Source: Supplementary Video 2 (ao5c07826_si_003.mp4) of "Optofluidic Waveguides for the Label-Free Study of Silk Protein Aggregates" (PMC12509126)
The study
The authors use liquid-filled hollow-core optical fibres, which guide light along a microfluidic channel, to follow aggregation of purified silk fibroin protein without labels and under continuous flow. There are no cells.

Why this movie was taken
It is the fluorescence half of an experiment alternating fluorescence and transmission images. A camera views the fibre's end facet: a central channel 30 µm wide surrounded by five thin-walled glass capillaries. Light at 275 nm from the side, over about 5 cm of fibre, excites the protein's own fluorescence, mainly from tryptophan; the fibre guides the emission to the camera through a 357 ± 44 nm filter. Grey level is ultraviolet intensity; display scaling of the movie is not stated. At t = 0 the water syringe was swapped for silk mixed with ethanol 2 h earlier (Methods: 5 g/L silk, 40% ethanol), flowing at 30 µL/h. Exposures last 10 s, 30 s apart; the printed clock runs from 0 to about 34.2 h. No scale bar.

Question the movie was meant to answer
Does the intrinsic fluorescence seen at the fibre end change over time after silk is introduced, and if so when, where and how?

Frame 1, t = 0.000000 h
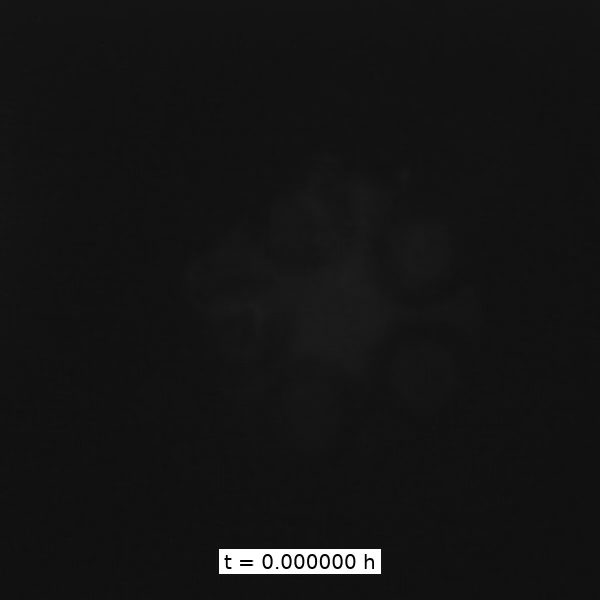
The system is purified silk fibroin, a largely glycine- and alanine-rich protein whose repetitive segments are loosely folded in water. From other work, ethanol strips water from these segments and favours β-sheet packing, so that chains associate into aggregates and eventually gels. Fibroin is the reporter as well as the subject: light at 275 nm excites its few tryptophans and its more abundant tyrosines, and the 357 nm band collects mainly tryptophan emission. That emission depends on how much protein is in the illuminated length, on how buried or quenched the tryptophans are, and on how well the fibre guides the light, so brightness alone will not measure aggregation.

The experiment asks whether fibroin passing through the channel, or accumulating in it, changes this signal over hours.

At the syringe swap, the fibre shows almost no protein fluorescence. A barely detectable glow fills the central channel and extends between the surrounding capillaries, with weaker patches inside some of them. The new silk has probably not reached the illuminated length, since water must first be displaced from the upstream tubing. The glow is therefore probably background from glass, water or leaked excitation, though traces of earlier protein cannot be excluded. No aggregate is visible.

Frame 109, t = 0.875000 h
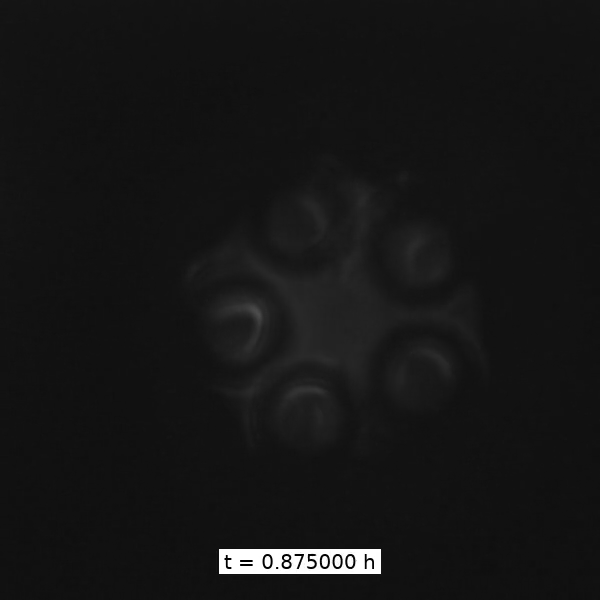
Fibroin is probably now reaching the illuminated length. Emission stays near its starting level for about 0.6 h, rises faintly in some capillaries by 0.76 h, then becomes clear throughout the structure by 0.875 h. At 30 µL/h, this delay corresponds to roughly 20 µL pumped, plausible for displacing water upstream, and it supports the earlier reading that the starting glow was mostly background.

The gain is uneven: crescents appear inside all five capillaries, strongest in one, while the central channel brightens only modestly and shows brighter margins. Fibroin may be entering the capillaries or adsorbing to their glass, but the incoming ethanol also changes the liquid's refractive index, and mixing with water could redirect guided emission into such arcs. The crescents therefore do not map protein concentration directly.

No discrete aggregate is visible. Arrival alone could explain the rise, so it does not show new β-sheet assembly; the mixture may already have contained aggregates formed during its 2 h in ethanol.

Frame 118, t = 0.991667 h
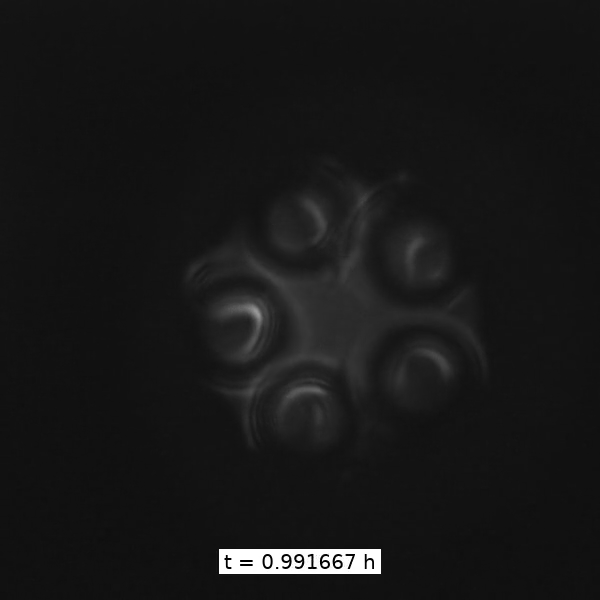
Fibroin is probably still becoming more concentrated in the illuminated length, because emission climbs steadily over these 7 min in all five capillaries, the gaps between them and, more modestly, the central channel. If all 30 µL/h passes through the fibre, the few tenths of a microlitre it holds over 5 cm should be exchanged within about a minute. A sharp front would therefore have finished by now. The slower rise suggests a front blurred by mixing with water upstream, or fibroin adsorbing to the glass; the images cannot separate these.

The crescents strengthen without moving and gain fine parallel fringes, most clearly in two neighbouring capillaries. Such fringes fit interference in guided light, so they should not be read as fibrils or protein layers. The central channel stays smooth, with no discrete aggregate, and the gain still requires no new β-sheet assembly.

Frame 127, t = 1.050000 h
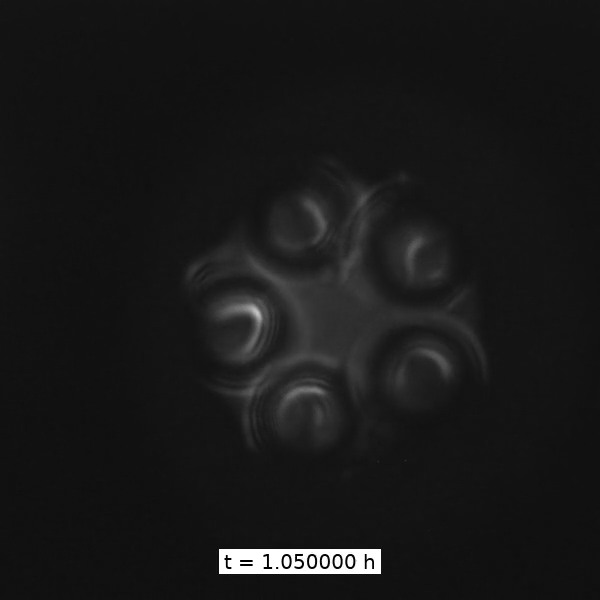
Fibroin is still arriving at nearly the pace of the preceding minutes. In only 3.5 min, emission rises by about 15% in the smooth central channel and by 20–30% in the capillaries and the gaps between them. The illuminated length has therefore not yet reached the protein content of the incoming mixture, which fits a front smeared out by mixing with water upstream. Adsorption of fibroin to the capillary glass could explain why the walls gain more than the channel, but redistribution of guided light would look similar.

The fringes become clearer around the two capillaries that already had them and faintly visible beside a third. Part of this is simply brighter light; a more uniform ethanol content along the fibre, blurring the interference less, could add to it. The crescents keep their positions and shapes, which does not suggest growing protein structures. No aggregate is visible in the channel, and nothing here requires new β-sheet assembly.

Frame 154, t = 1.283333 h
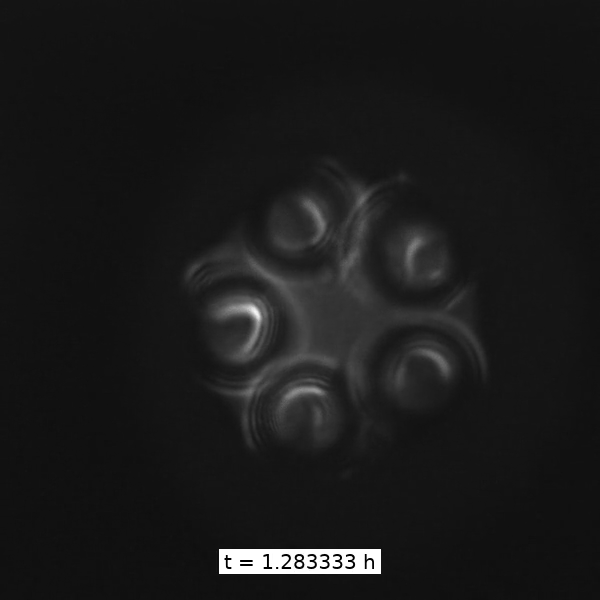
Fibroin fluorescence rises more slowly now but has not levelled off. Over these 14 min, emission grows by about 14% in the central channel, 23–38% in the capillaries and 28–41% in the gaps, with more than half of the gain in the first half. About 7 µL passes, many times the volume of the illuminated length, so the early front has gone by. The continuing rise could be the last water-diluted liquid clearing from upstream, or fibroin collecting on the glass.

The capillaries and gaps gain two to three times as much as the channel, which either adsorption to the walls or changing light guiding would produce. Adsorption would have to outrun bleaching, because wall-bound tryptophans are exposed to 275 nm light repeatedly, whereas flowing protein is replaced within about a minute.

The fringes become clearer, including around the third capillary, while the crescents stay in place. The channel remains smooth, so any aggregates are too small or too dilute to show here.

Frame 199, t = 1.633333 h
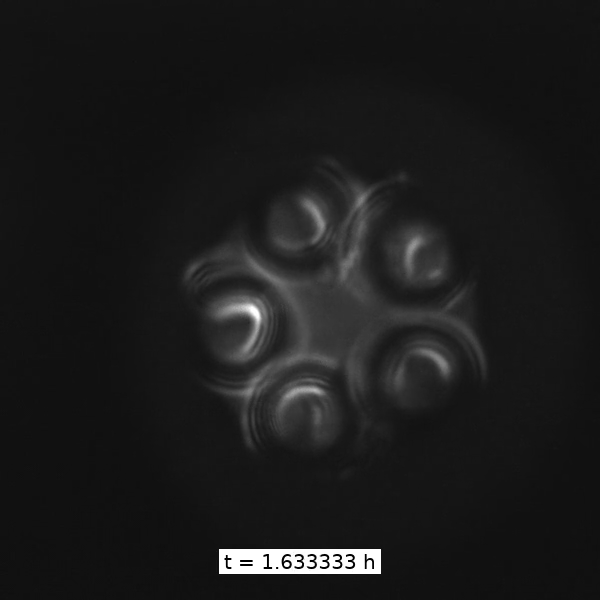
Fibroin emission keeps climbing steadily, so the system is not at a plateau. Over these 21 min, while about 10 µL is pumped, the central channel brightens by about 10% and the capillaries and gaps by about 20–28%. The brightest crescent reaches the top of the display scale, so its true gain is larger than it looks. The fringes keep their positions and spacing, so the liquid's refractive index, and hence its ethanol content, is probably close to steady; a simple change of solvent is a weak explanation for the rise.

Fibroin accumulating on the glass, or a long tail of mixing upstream, could add the signal. In the paired ultraviolet transmission movie, light through the channel has fallen to about a fifth of its starting level by now, so the contents are absorbing or scattering more along the fibre even while the fluorescence grows. Absorption by the added protein would contribute to that loss, so it does not by itself show aggregation.

Each portion of liquid probably spends only about a minute in the illuminated length, so flowing fibroin has aged mainly in the syringe and tubing, now about 3.6 h after mixing. No discrete aggregate is visible.

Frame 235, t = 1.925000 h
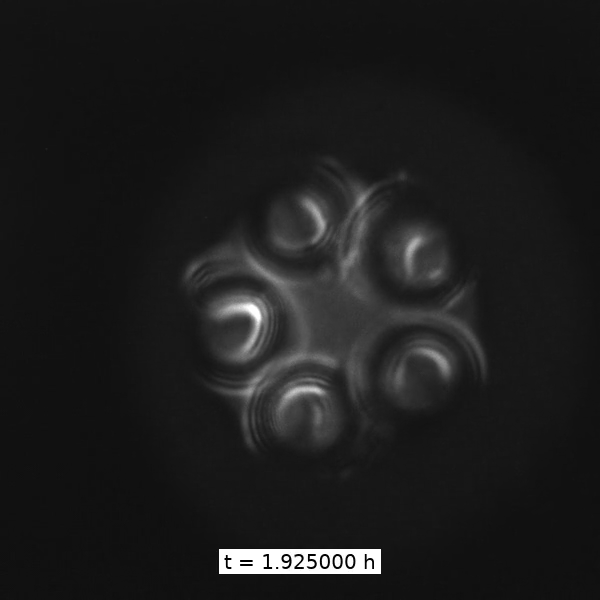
Fibroin fluorescence is still rising. Over these 17.5 min, the capillaries brighten by about 14–20%, the gaps by 11–18% and the smooth central channel by about 7%, while the fringes hold their positions. About 9 µL is pumped, enough to replace the liquid in the illuminated length many times, so simple filling should be long over. The continued gain beside the glass suggests slow build-up of fibroin on the walls or a slowly changing path for its emission.

The faint glow in the solid glass outside the hollow structure grows faster, by more than a quarter, so a larger share of the emission may be leaving the liquid, as increasing scatter would cause. Glare from the brighter crescents could contribute. The fixed fringes suggest that no thick protein layer is forming, since one would probably shift the guided light; a thin film could escape notice.

Fibroin is now about 3.9 h past mixing with ethanol. β-sheet assembly may be advancing in the syringe and tubing, but no aggregate is visible in the channel.

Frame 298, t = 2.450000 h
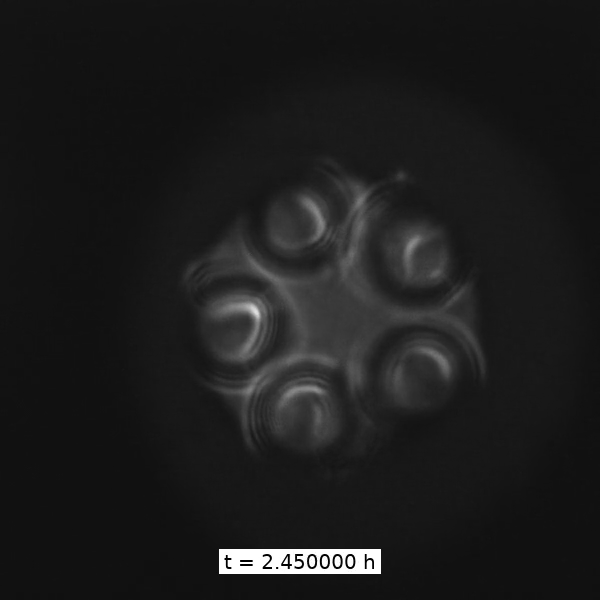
Fibroin emission passes its peak and begins to fall near the glass, in a way that points to a change in how the fibre carries light rather than a simple loss of protein. The capillaries and gaps rise until about 2.15 h, then turn over; by 2.45 h the capillaries have lost about 14–30% and the gaps 12–25%, most in the brightest capillary. The central channel keeps nearly the same smooth glow. Less fibroin, a weaker lamp or general tryptophan quenching should have dimmed the channel too.

The paired ultraviolet transmission movie supports this: light through the channel drops from about 13% to 2% of its starting level over the same half hour. Fibroin, now about 4.4 h past mixing with ethanol, may have formed aggregates or a rough wall film that scatters guided light along the fibre. The surviving channel glow would then come mostly from protein near the camera end. Scattering would weaken crescents while leaving fringe positions fixed, as seen here. Bleaching of wall-bound fibroin could dim the crescents but would not explain the lost transmission. No discrete aggregate is visible, so β-sheet assembly remains an inference.

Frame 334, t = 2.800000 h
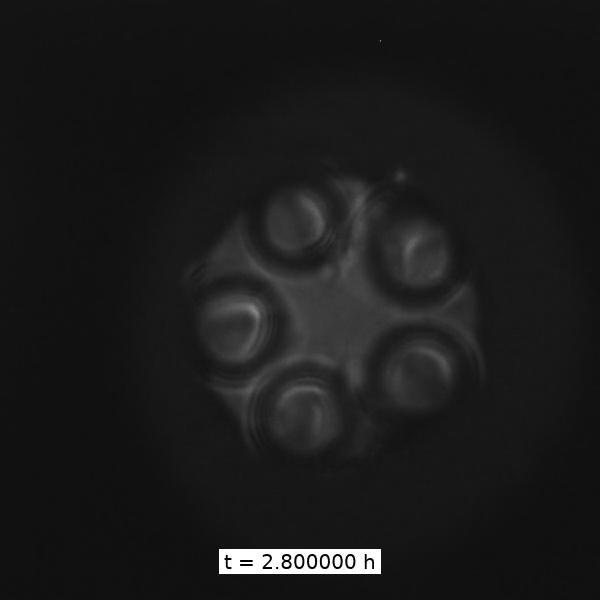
Fibroin emission keeps shifting from bright, structured light in the capillaries toward a more even glow, which fits growing scatter along the fibre. Over these 21 min the crescents dim steadily in all five capillaries, and the fringes lose contrast without moving. The central channel holds its glow or brightens very slightly, so fibroin is probably still arriving at a similar concentration, and a weaker lamp becomes less likely.

Aggregates in the liquid, or a rough fibroin film on the glass, would scramble or remove guided light, blurring interference while leaving the channel's less structured glow. Bleaching of wall-bound fibroin could dim the crescents but explains the fading fringes less directly. The fixed fringe positions argue against a large change in ethanol content.

The bright band in one gap between capillaries looks slightly patchier, perhaps from material on the glass, but no distinct aggregate can be identified. Fibroin is now about 4.8 h past mixing, and β-sheet assembly is still inferred: this signal cannot distinguish it from other forms of clumping.

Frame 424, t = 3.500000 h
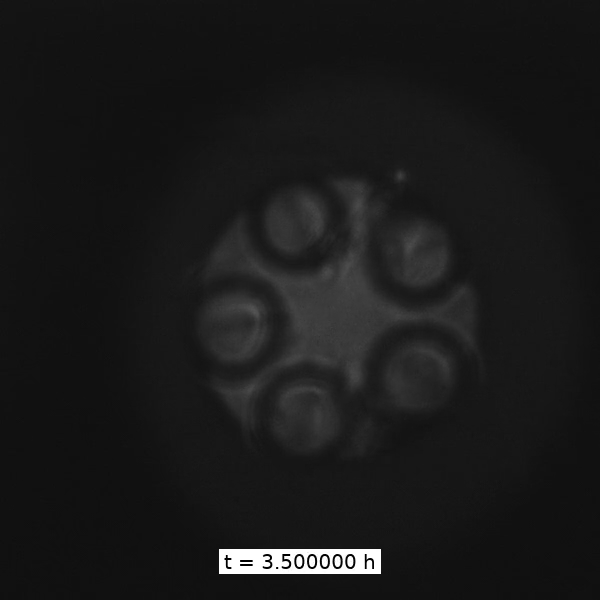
Fibroin emission keeps losing its guided structure while the glow from the central channel persists, which strengthens the case for growing scatter along the fibre. Over these 42 min the capillaries lose about 13–25% and the gaps between them 11–19%, without a sudden step, and the fringes almost vanish. The channel stays as bright as before, so fibroin is probably still being delivered at a similar concentration, now about 5.5 h past mixing.

The slow, progressive course fits aggregates becoming larger or more numerous as the supply ages, or a fibroin film roughening the glass; a passing clump would be swept out. Slow ethanol drift remains less likely, because the remaining crescents and fringes have not shifted.

Small patches in one gap between capillaries stay in place despite about 21 µL of flow, so they are probably attached material or fixed optical features near the facet, not drifting aggregates. β-sheet assembly remains inferred.

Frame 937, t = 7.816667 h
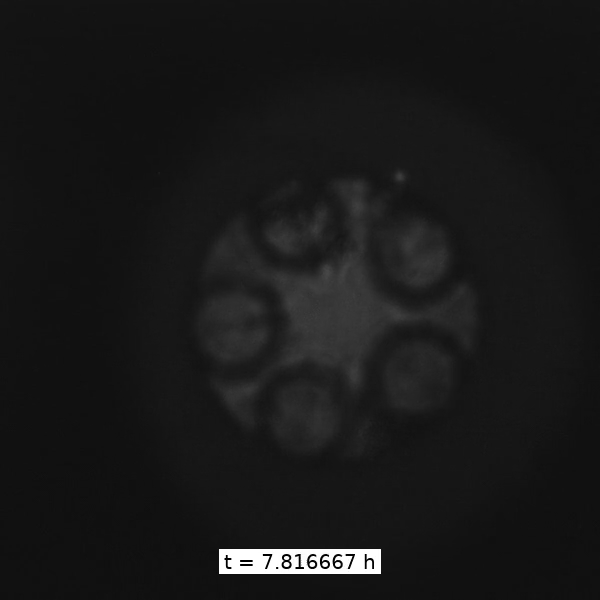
One capillary abruptly gains a lasting obstruction, the first local sign in this movie that material is being held. Between about 4.03 and 4.08 h, within 3.5 min, its smooth glow breaks into dark and bright patches and it loses about 40% of its emission, while the other four capillaries and the channel do not change. So sudden an onset fits something arriving ready-made, such as a detached gel fragment, a clump of aggregates, a bubble or debris, better than fibroin growing slowly on the spot. The mottling then persists to 7.8 h with only small changes, although about 112 µL passes, so the material is held rather than drifting. Its fine detail suggests it lies near the facet. It blocks or scatters emission more than it adds any, so fluorescence cannot identify it.

The other four capillaries lose most of their remaining crescents by about 5 h and then keep dimming slowly, leaving faint streaks and a dark notch. The inferred scatter has thus largely erased the guided structure. The central channel reaches its brightest at about 4.7 h and ends the interval only about 7% dimmer than at 3.5 h, so fibroin, now about 9.8 h past mixing, probably still flows there without blockage. β-sheet content remains untested.

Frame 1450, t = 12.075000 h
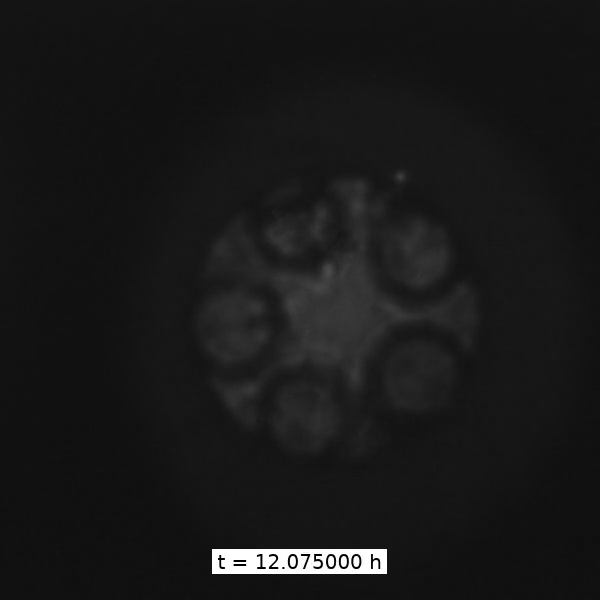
Fibroin emission has settled into a second, less structured state that changes slowly, with one abrupt local event beside the deposit. Over these 4.3 h the central channel dims only about 5%, and the capillaries about 5–12%, while about 128 µL passes. Fibroin, now about 14 h past mixing, is therefore probably still being delivered without the fibre clogging.

The material at the mottled capillary stays in place, and its bright and dark patches become somewhat coarser. A small bright patch where this capillary meets the channel stays nearly constant until about 9.45 h, then brightens by about 12% within 3.5 min and keeps most of that gain, while the channel beside it hardly changes. A held gel or aggregate shifting suddenly, or a small piece attaching, could do this; slow growth would not. The patch may be fibroin-rich material or emission scattered toward the camera, which fluorescence alone cannot separate. A second, weaker patch is faintly visible at the mouth of a neighbouring capillary.

No crescents or fringes return, so whatever disrupted guiding has not washed out. This favours attached material or continued delivery of scattering aggregates, with β-sheet assembly still untested.

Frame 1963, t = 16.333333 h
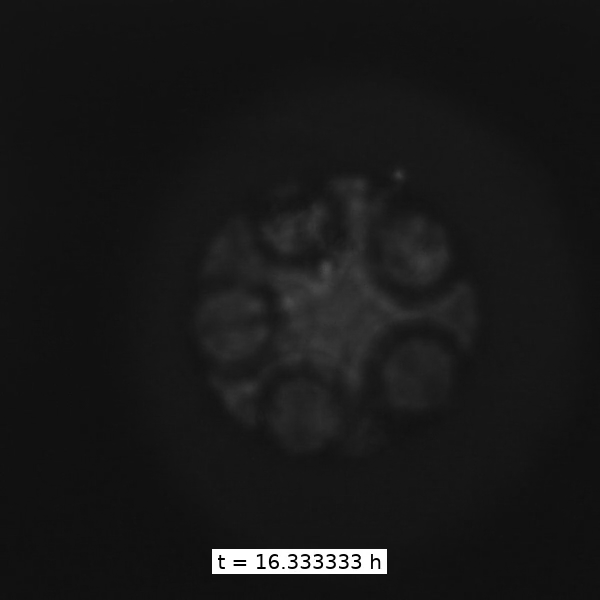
Fibroin has probably begun to change how light travels in the central channel. Over these 4.3 h its glow loses about 11% and becomes steadily grainier. A second small bright patch, already faint at the start where the channel meets a capillary next to the mottled one, strengthens slightly and stands out more as its surroundings dim. The other four capillaries fall by a similar 6–10% while about 128 µL passes, so fibroin, now about 18.3 h past mixing, is probably still being supplied, though somewhat less of its emission is reaching the camera.

Clumps drifting through would blur within each 10 s exposure, so the persistent patch suggests attached aggregate or gel. The channel's fine grain could instead be speckle, from guided light scattered upstream.

The deposit at the mottled capillary stays but rearranges, and this capillary alone brightens by about 12%. The capillary on its other side grows patchier, so disturbance is no longer confined to one site. Slow accumulation fits this spread, but β-sheet content remains untested.

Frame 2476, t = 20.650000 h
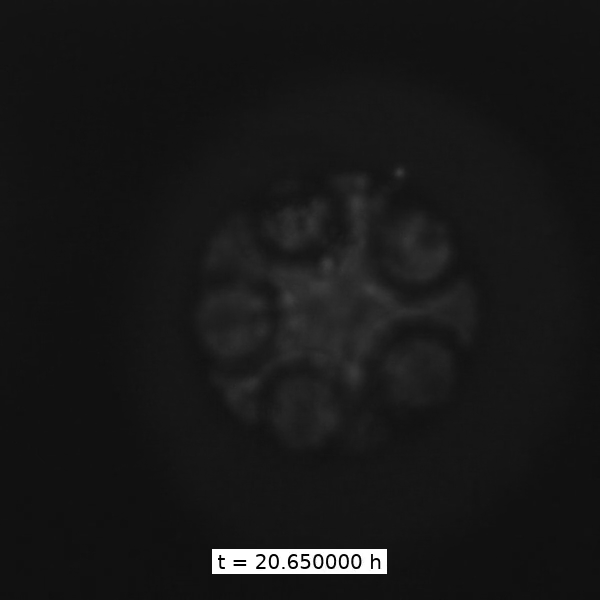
Less fibroin emission now reaches the camera through the middle of the central channel, while its edges hold up. Over these 4.3 h the channel centre loses about 28%, roughly twice the loss in most capillaries, and its grain coarsens. A short stretch of edge beside the patchy capillary brightens by about a tenth, clearest after about 19 h, and a spot at the mouth of the gap opposite the mottled capillary holds its brightness and so stands out. The two earlier bright patches stay in place through about 130 µL of flow, as attached material would, but they fade by about 15–20%.

Fibroin-rich material building up along the margins, scattering or absorbing light along the fibre, could produce this pattern. So could a change in which light patterns the fibre carries, or less soluble protein arriving, now about 22.7 h past mixing. The whole facet image also shifts by about 1 µm, so slow alignment drift may contribute, although drift alone should not dim the centre so selectively.

Inside the patchy capillary, emission reorganises into a curved band with a darker notch. The mottled deposit rearranges only slightly, and β-sheet content is still untested.

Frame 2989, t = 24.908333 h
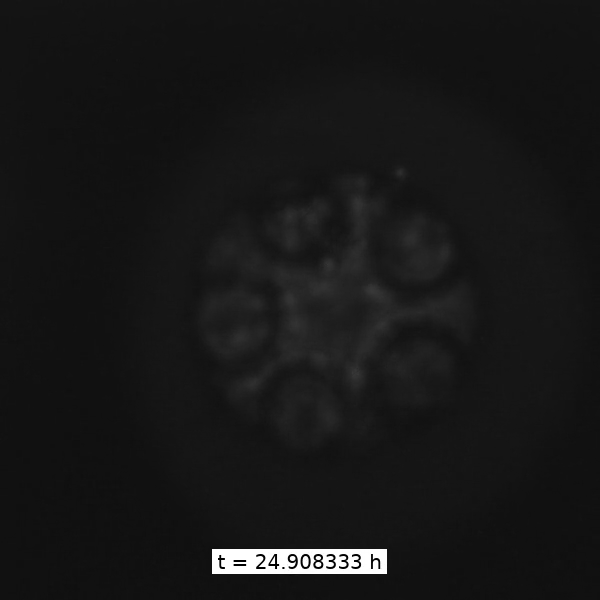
The centre of the channel is losing fibroin emission quickly while its margins hold, so light is increasingly confined to the edges. Over these 4.3 h the centre dims by about 42%, twice the roughly 20% lost in the capillaries. The edge beside the patchy capillary, the mouth of the gap opposite the mottled one, and a bright line along the capillary across from it keep nearly their earlier brightness. The two older patches stay in place while about 128 µL is pumped, as attached gel or aggregate would, but they fade by about a quarter.

A wall film that scatters or absorbs guided light could produce this dark centre and brighter rim, but so could a change in which light patterns the fibre carries. The glow in the surrounding solid glass falls by only about a tenth, so much emission is probably still being produced but not reaching the camera through the channel. Loss of fibroin, now about 26.9 h past mixing, as large aggregates upstream could add to the dimming, so a steady supply cannot be assumed.

Inside the other capillaries, emission becomes more banded or ring-like, so the disturbance now affects most of the structure. The mottled deposit only rearranges slightly, and β-sheet content remains untested.

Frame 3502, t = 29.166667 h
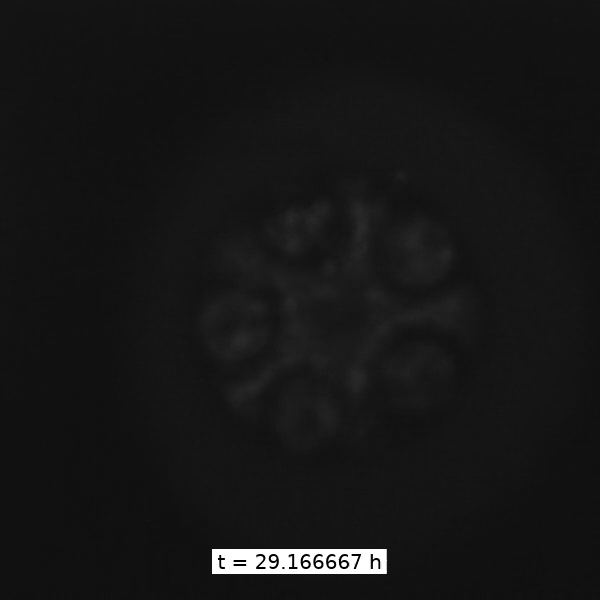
Fibroin emission keeps falling fastest in the middle of the channel, and the fall now reaches the margin patches too. Over these 4.3 h the channel centre loses about 57% and becomes the darkest part of the core, while the capillaries lose about 25–29%. The losses are gradual, without a sudden step. One outer gap is an exception, brightening slightly until about 27.8 h. Between 2 and 3 h the crescents faded while the channel kept its glow, so this is a different kind of loss.

Less soluble fibroin may be arriving, now about 31.2 h past mixing, if aggregates settle or stick upstream. Stronger scatter or absorption along the core would explain the selective loss at its centre better than a weaker lamp or uniform tryptophan quenching. The glow in the surrounding glass falls only about 12%. The facet image drifts back by nearly 1 µm during this time while the dimming continues, so alignment drift is an unlikely main cause.

The patches at the channel margins stay in place through about 128 µL but fade strongly, so this interval gives no direct support for their growth. They may partly scatter emission generated upstream, or their own tryptophans may be bleaching. The mottled deposit remains.

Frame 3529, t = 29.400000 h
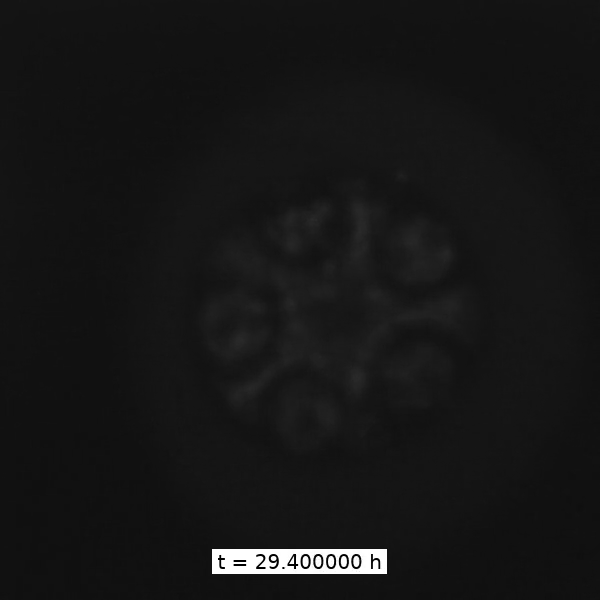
Fibroin emission has almost stopped changing on this timescale. Over these 14 min, while about 7 µL is pumped, the channel keeps its darker centre and brighter margins; the centre slips by a few per cent and the capillaries and gaps barely change. Liquid in the illuminated length should have been replaced several times, so fibroin now about 31.4 h past mixing arrives with much the same signal. The dimming of the preceding hours is therefore gradual, and slow loss of protein, growing scatter or a slowly weakening lamp all remain possible.

No patch changes on its own. The small bright patch where the mottled capillary meets the channel continues its slow fade by about 6%, close to what its neighbours lose, so nothing shows attached material breaking away. The mottled deposit and the margin patches stay in place, as attached gel or aggregate would; β-sheet content remains untested.

